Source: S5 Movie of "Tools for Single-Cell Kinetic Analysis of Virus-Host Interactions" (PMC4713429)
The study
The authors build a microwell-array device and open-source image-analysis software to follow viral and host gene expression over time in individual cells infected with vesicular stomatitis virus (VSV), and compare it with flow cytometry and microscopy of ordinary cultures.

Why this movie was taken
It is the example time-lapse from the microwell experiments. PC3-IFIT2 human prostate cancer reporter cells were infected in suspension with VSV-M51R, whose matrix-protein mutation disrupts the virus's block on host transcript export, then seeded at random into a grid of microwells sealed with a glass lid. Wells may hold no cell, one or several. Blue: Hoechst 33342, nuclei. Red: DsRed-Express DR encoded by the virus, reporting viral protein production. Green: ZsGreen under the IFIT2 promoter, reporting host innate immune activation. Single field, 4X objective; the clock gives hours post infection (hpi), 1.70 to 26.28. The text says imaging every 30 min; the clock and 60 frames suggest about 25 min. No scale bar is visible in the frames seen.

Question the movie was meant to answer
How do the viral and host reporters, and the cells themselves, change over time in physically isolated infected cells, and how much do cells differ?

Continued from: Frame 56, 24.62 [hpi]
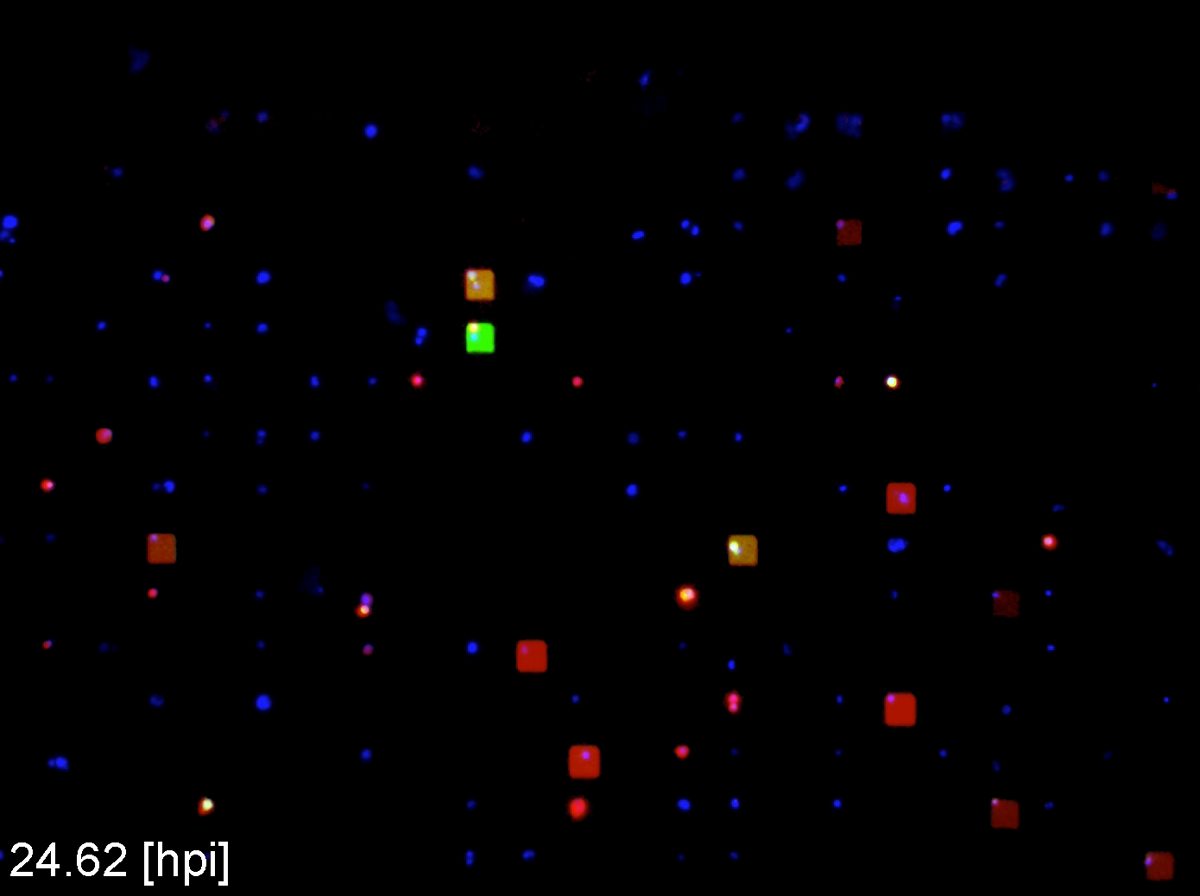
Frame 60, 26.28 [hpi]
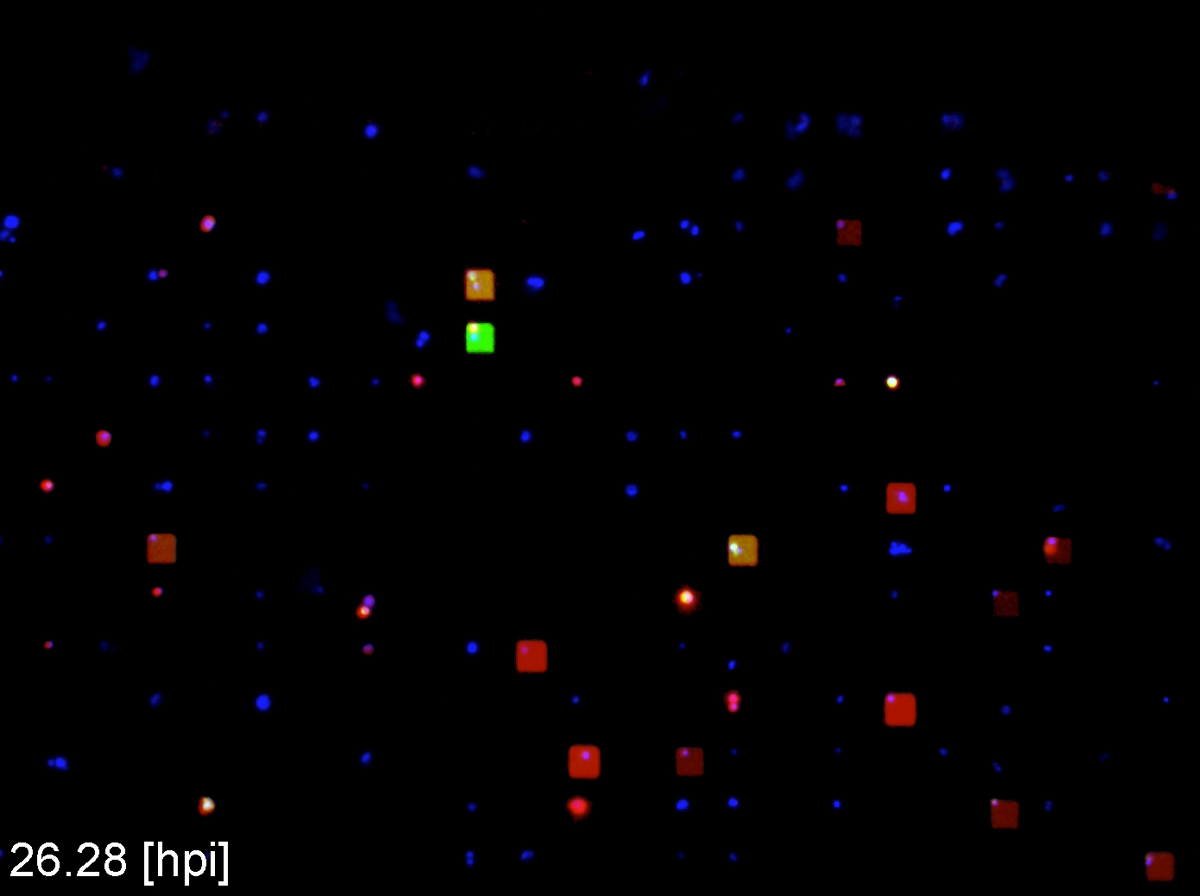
The last deaths show that lysis can pass through a leaky stage. One DsRed cell has begun losing DsRed into its well at 25.45 hpi while its body stays bright, and by 25.87 its DsRed fills the well evenly, leaving only a Hoechst-stained remnant. In a distant well, another DsRed cell becomes two-lobed at 25.87, probably by blebbing, and at 26.28 a dim pool surrounds its still bright body. Soluble protein should cross a well quickly, so this retention suggests limited membrane damage or a ruptured bleb. Neither pool shows clear ZsGreen, yet both cells had mounted a host response: the first had lost its ZsGreen long before, and the second loses most of what remained between 24.62 and 26.28. A late pool therefore records what is left at death, not whether the cell ever responded. Their staggered leaks do not add to the clustering that hinted at shared stress.

By the end, infected cells have differed in onset, reporter order, balance and time of death. Some bright cells remain intact, including one that had blebbed hours earlier, and most silent cells stay silent, whether uninfected or blocked before detectable expression.

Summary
VSV-M51R replicates in the cytoplasm while the infected cell may sense viral RNA and switch on IFIT2; DsRed and ZsGreen report these two programs. At 1.70 hpi both are essentially silent. Between 4.20 and 5.03 hpi the first cells light up, some with ZsGreen first and others with DsRed. By 8.37 about two dozen carry DsRed, and several carry both reporters. Slow infections keep appearing: one cell shows DsRed only from about 18.4 and is bright in both by 21.28. In at least ten cells ZsGreen later falls well below its peak while DsRed persists. From 10.87, infected cells lyse and their wells trap the released reporter. Three wells hold such pools at 14.62, eight at 21.28 and about fourteen at 26.28, one still surrounding a bright cell body. Lysis takes DsRed-only, weakly expressing and doubly positive cells alike, and one intense ZsGreen cell without detectable DsRed. Some bright cells survive to the end, one of them after hours of blebbing. Only about a quarter of the roughly 140 nuclei ever gain a reporter; the rest are uninfected, blocked before detectable expression or below the display.

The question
The movie answers this partly. It clearly shows that isolated cells differ in onset, reporter order, balance and time of death. The frames at 5.03 and 8.37 show virus-first and host-first cells, those at 14.62 and 21.28 show late onsets beside early lyses, and 26.28 shows lysed wells beside intact bright cells. Of 25 separately traceable responders, about 14 show DsRed first, five ZsGreen first and five DsRed only. Individual cells tend to gain one reporter, often the other within hours, and many then lyse, often after losing ZsGreen. The movie does not give expression rates or a reliable distribution of levels, because bright cells saturate the display and dim signals may fall below it. It cannot separate uninfected from resistant cells: in the companion microwell plot for this virus nearly 90% of cells become reporter-positive by 22 hpi, so the silent majority here may not be typical. Shared wells are not fully isolated.

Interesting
1. At least ten doubly positive cells lose ZsGreen but keep DsRed, starting at about 6 hpi and including both of the first ZsGreen cells. Leakage should remove both, and released ZsGreen in a lysed well stays steady, which argues against bleaching. VSV may be blocking replacement of host protein despite M51R, or the IFIT2 response may be transient. Confident in the loss, low to moderate in the cause. Test: measure nascent protein synthesis, IFIT2 mRNA and ZsGreen half-life in the same cells.

2. In two shared wells, a DsRed-positive cell's partner switches on ZsGreen at about 8.4 and 10.0 hpi, and one partner lyses by 14.62 without detectable DsRed. Interferon may pass within wells and sensitise cells to death. Low to moderate confidence, since hidden infection fits too. Test: interferon-receptor blockade, viral RNA FISH and caspase inhibition.

3. Lyses in distant wells coincide within single 25-minute intervals at 14.62, 16.28, 20.03 and 24.20 hpi, yet partners can die separately. Fifteen lyses give six coinciding pairs where random timing gives about 2.8, which chance would match or exceed about 6% of the time. A shared stress, perhaps from imaging or sealing, may tip fragile cells. Low confidence with so few events. Test: vary light dose and compare event timing with random simulations, including uninfected controls.

